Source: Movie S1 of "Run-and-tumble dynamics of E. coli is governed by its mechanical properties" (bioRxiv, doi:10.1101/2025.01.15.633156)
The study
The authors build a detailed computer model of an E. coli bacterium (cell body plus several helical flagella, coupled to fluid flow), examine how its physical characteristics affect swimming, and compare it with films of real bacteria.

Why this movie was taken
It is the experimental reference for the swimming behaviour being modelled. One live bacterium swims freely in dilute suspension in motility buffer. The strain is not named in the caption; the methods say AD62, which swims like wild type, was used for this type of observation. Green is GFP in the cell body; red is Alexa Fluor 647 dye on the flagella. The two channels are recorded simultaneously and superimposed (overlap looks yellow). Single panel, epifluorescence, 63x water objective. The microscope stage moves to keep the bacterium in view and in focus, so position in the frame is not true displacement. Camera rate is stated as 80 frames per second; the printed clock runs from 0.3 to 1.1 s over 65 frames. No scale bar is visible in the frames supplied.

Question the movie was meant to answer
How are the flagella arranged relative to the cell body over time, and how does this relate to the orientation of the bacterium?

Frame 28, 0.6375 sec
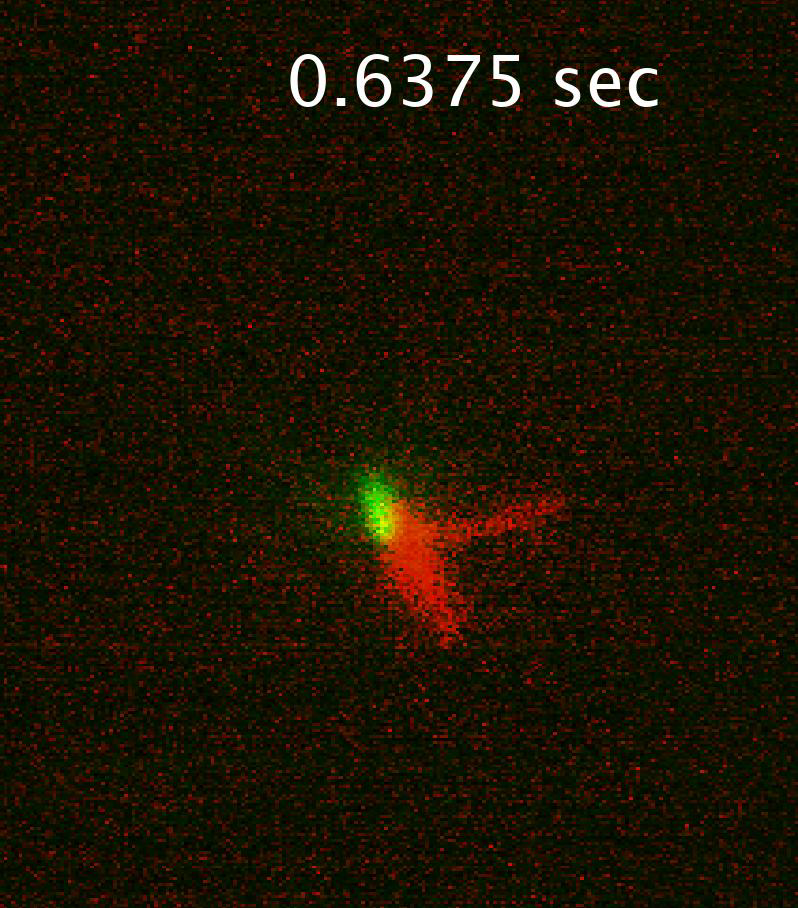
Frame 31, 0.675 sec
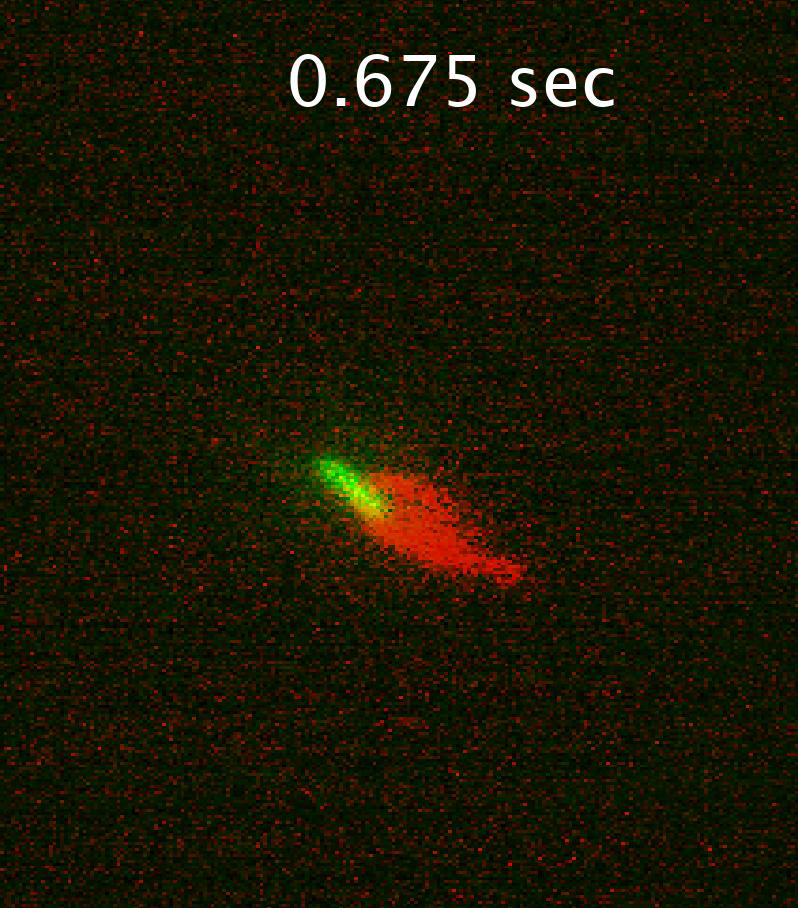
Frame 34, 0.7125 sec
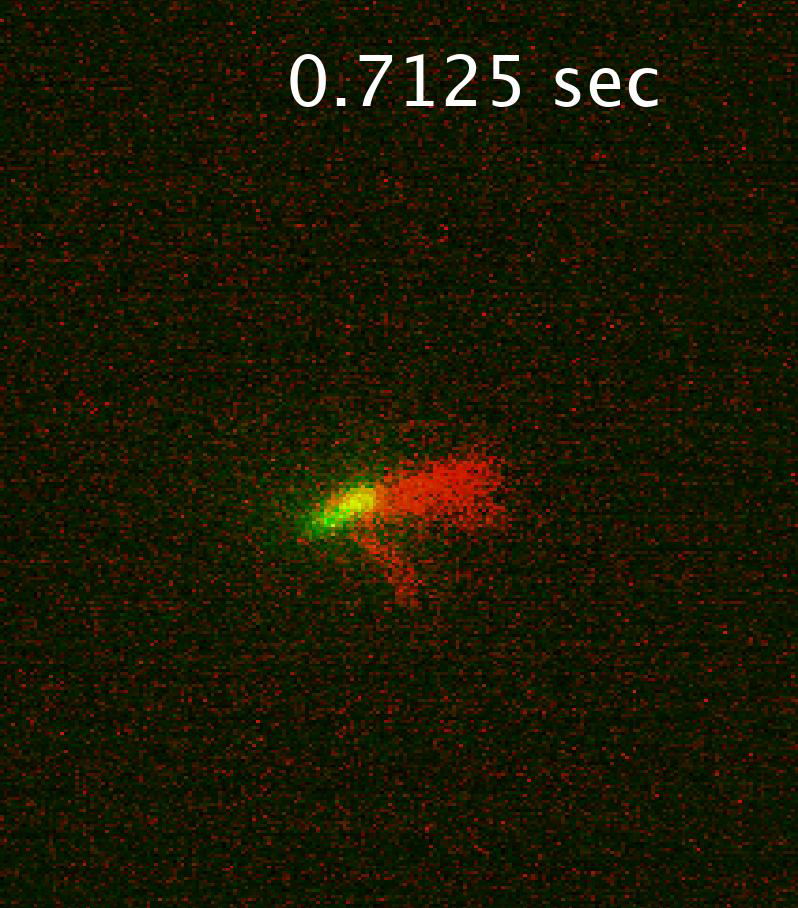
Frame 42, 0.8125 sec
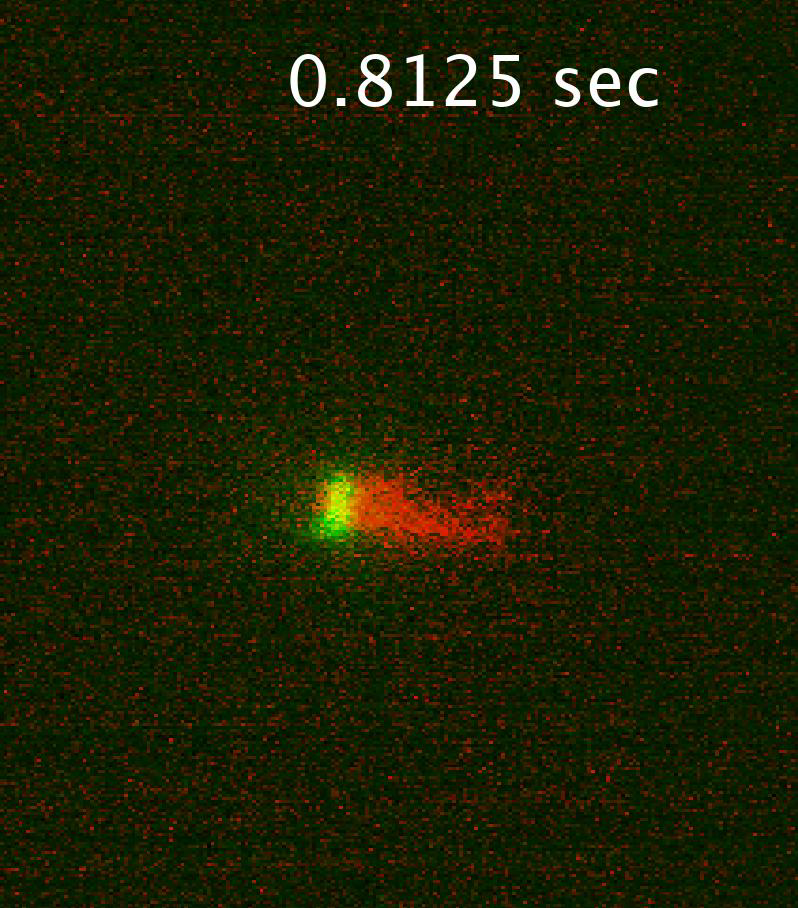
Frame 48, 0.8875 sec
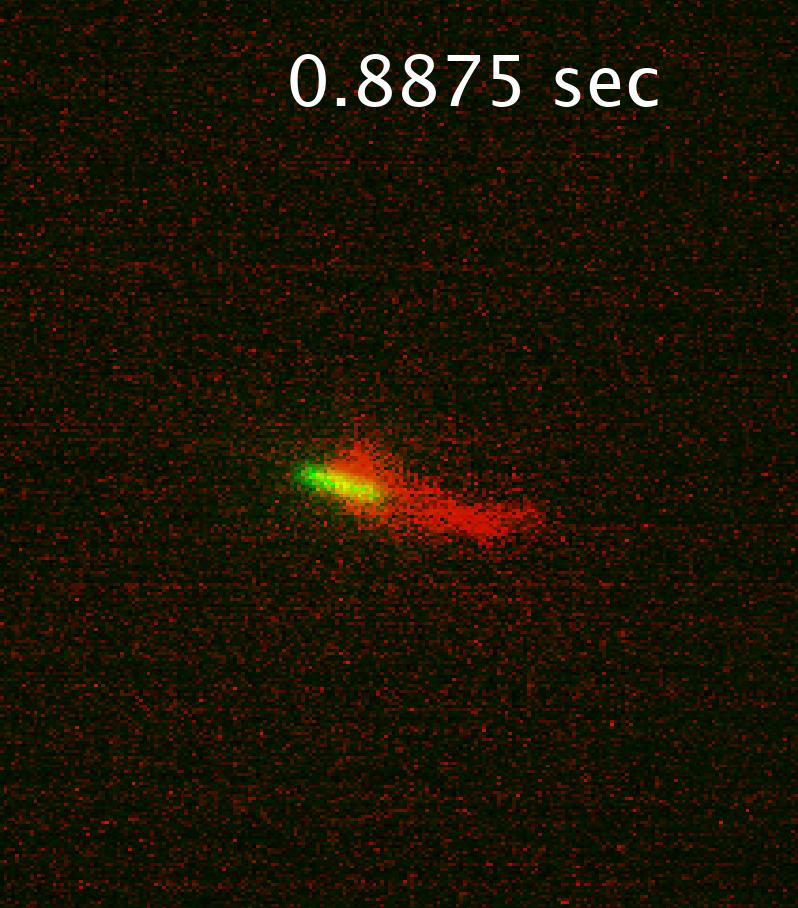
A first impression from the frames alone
The body flips through crosswise in one sense, then back through nearly the same crosswise angle in the other. Seen: from 0.675 to 0.7125 s the body turns about 110 degrees in one sense, crosswise at 0.7 s. From 0.8 to 0.8375 s it turns about 150 degrees in the opposite sense, and its crosswise image angles at 0.7 and 0.8125 s nearly match. The second flip therefore looks like a retracing of the first, about 0.11 s later, rather than an independent reorientation. The notes record two possible end swaps but not that their senses are opposite. Inference: crossed or twisted filaments and hooks could store strain and unwind, or a filament group at one end could pull first one way and then the other as motors change direction. A wide precession of the body under a loose bundle is a further possibility.

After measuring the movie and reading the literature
Tumbling bacterium's body swings crosswise twice, opposite ways
While its tail of flagella re-forms after a tumble, the body of one E. coli appears to turn crosswise twice, in opposite directions on the screen, but it points almost straight along the line of sight in between and its two ends cannot be told apart, so the film does not show that the second turn retraces the first.

The test this claim needs, following a marked pole in three dimensions, cannot be run on these films, and the substitutes are mixed. The finding is one pair of turns in one cell.

What is seen: after a tumble, while several filament groups still trail from the body, its axis moves from 141 to 30 degrees over frames 31-34 and from 17 to 167 degrees over frames 41-44, crosswise at 78 and 77 degrees. The projected senses are opposite if the shorter path is taken between frames. No splice was found.

What is not shown is retracing. Relative to the tail the crosswise angles are about 88 and 81 degrees, other sampled angles differ by 13 degrees, and an earlier swing precedes the pair. Two turns differ in sense half the time by chance. Run wobble takes about three frames per cycle, so precession sampled too slowly could give large apparent turns; motion-blur fits disfavour this only weakly.

Between the turns the body is nearly end-on, about 80 degrees out of the image plane at frame 38. The brighter, sharper end lies on the right before and on the left after, as expected if the body tips through the line of sight and its ends change places. As a control I scored the same switch elsewhere: it occurred in 2 of 2 end-on intervals of this cell, one being this event, and in 1 of 17 control intervals, but also in 8 of 20 control intervals in S11. The marker is therefore suggestive, not specific, and focus changes are not excluded. It also speaks against part of my reading: the soft end stays on the same side across both crosswise turns, which favours precession without an end swap there. I give the end-over-end tip 0.45, precession alone 0.35 and true retracing 0.12. The mechanical cause is untested.

Large swings occur in 3 of 3 other independent recordings; an opposed pair occurs in 1 of 3, S10, +145 then -77 degrees. S13 contains S1, and S14 is S11, so neither is a repeat.

The source paper does not report the turns. Figure 1 jumps from 0.6375 to 1.1 s; Figures 9 and 10 show single stills; the text, searched by keyword, gives run wobble and before/after tumble angle. The nearest paper opened describes head-to-tail reversal of jammed E. coli. What remains new is one undersampled pair of opposed projected turns, a small case of a known kind of motion.

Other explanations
1. Wide precession about a loose bundle, sampled too slowly, with no end swap in the crosswise turns (0.35). For: run wobble near 28-33 Hz, 2.5-3 frames per cycle; the soft end stays on the same side across both turns; the greener end leads in clear frames. Against: needs projected jumps of about 115-130 deg per frame; blur fits disfavour 80 deg sweeps, weakly. It can coexist with a tip at frame 38.
2. True retracing by stored strain or a filament group pulling both ways (0.12). For: opposite projected senses and crosswise image axes 1 deg apart; one opposed pair in S10. Against: the brighter end changes side at frame 38; 7 deg mismatch relative to the tail; opposite senses arise half the time by chance with two turns.
3. Segmentation, display or splicing artefact (0.03). Against: stable thresholds and uniform frame differences; same axis values in S13.
Remainder (0.05): other paths.

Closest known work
Nearest opened: PMC7326100 (passages), head-to-tail reversal of E. coli with labelled filaments. Same: body and flagella exchange ends. Differs: jammed cells, no motor switching, no opposed pair. What is left as new is one undersampled pair of opposed projected turns in one free-swimming cell. PMC12173490 (passages): published source; wobble and tumble angles, no frame-by-frame swings found. PMC6126814 (passages): body wobble from an off-axis bundle, Salmonella hook mutants. PMC8291660 (passages): model of body reorientation in tumbles; opposed turns not found in the passages read. PMC7522084 (search opening only): forward-backward swimming, a different mode.

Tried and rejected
First swept-rod fit was unstable and replaced by a check, which is still weak. Red overlap as a pole marker rejected: it follows the trailing end. Brighter/sharper end as a pole marker: suggestive in this cell, not specific in S11, and silent or contrary for the crosswise turns. S13 and S14 as repeats rejected as duplicates. No significance test for opposed pairs: too few events. The S13 tilt values in a check use a longer reference length and are larger than; they were used only to choose intervals.

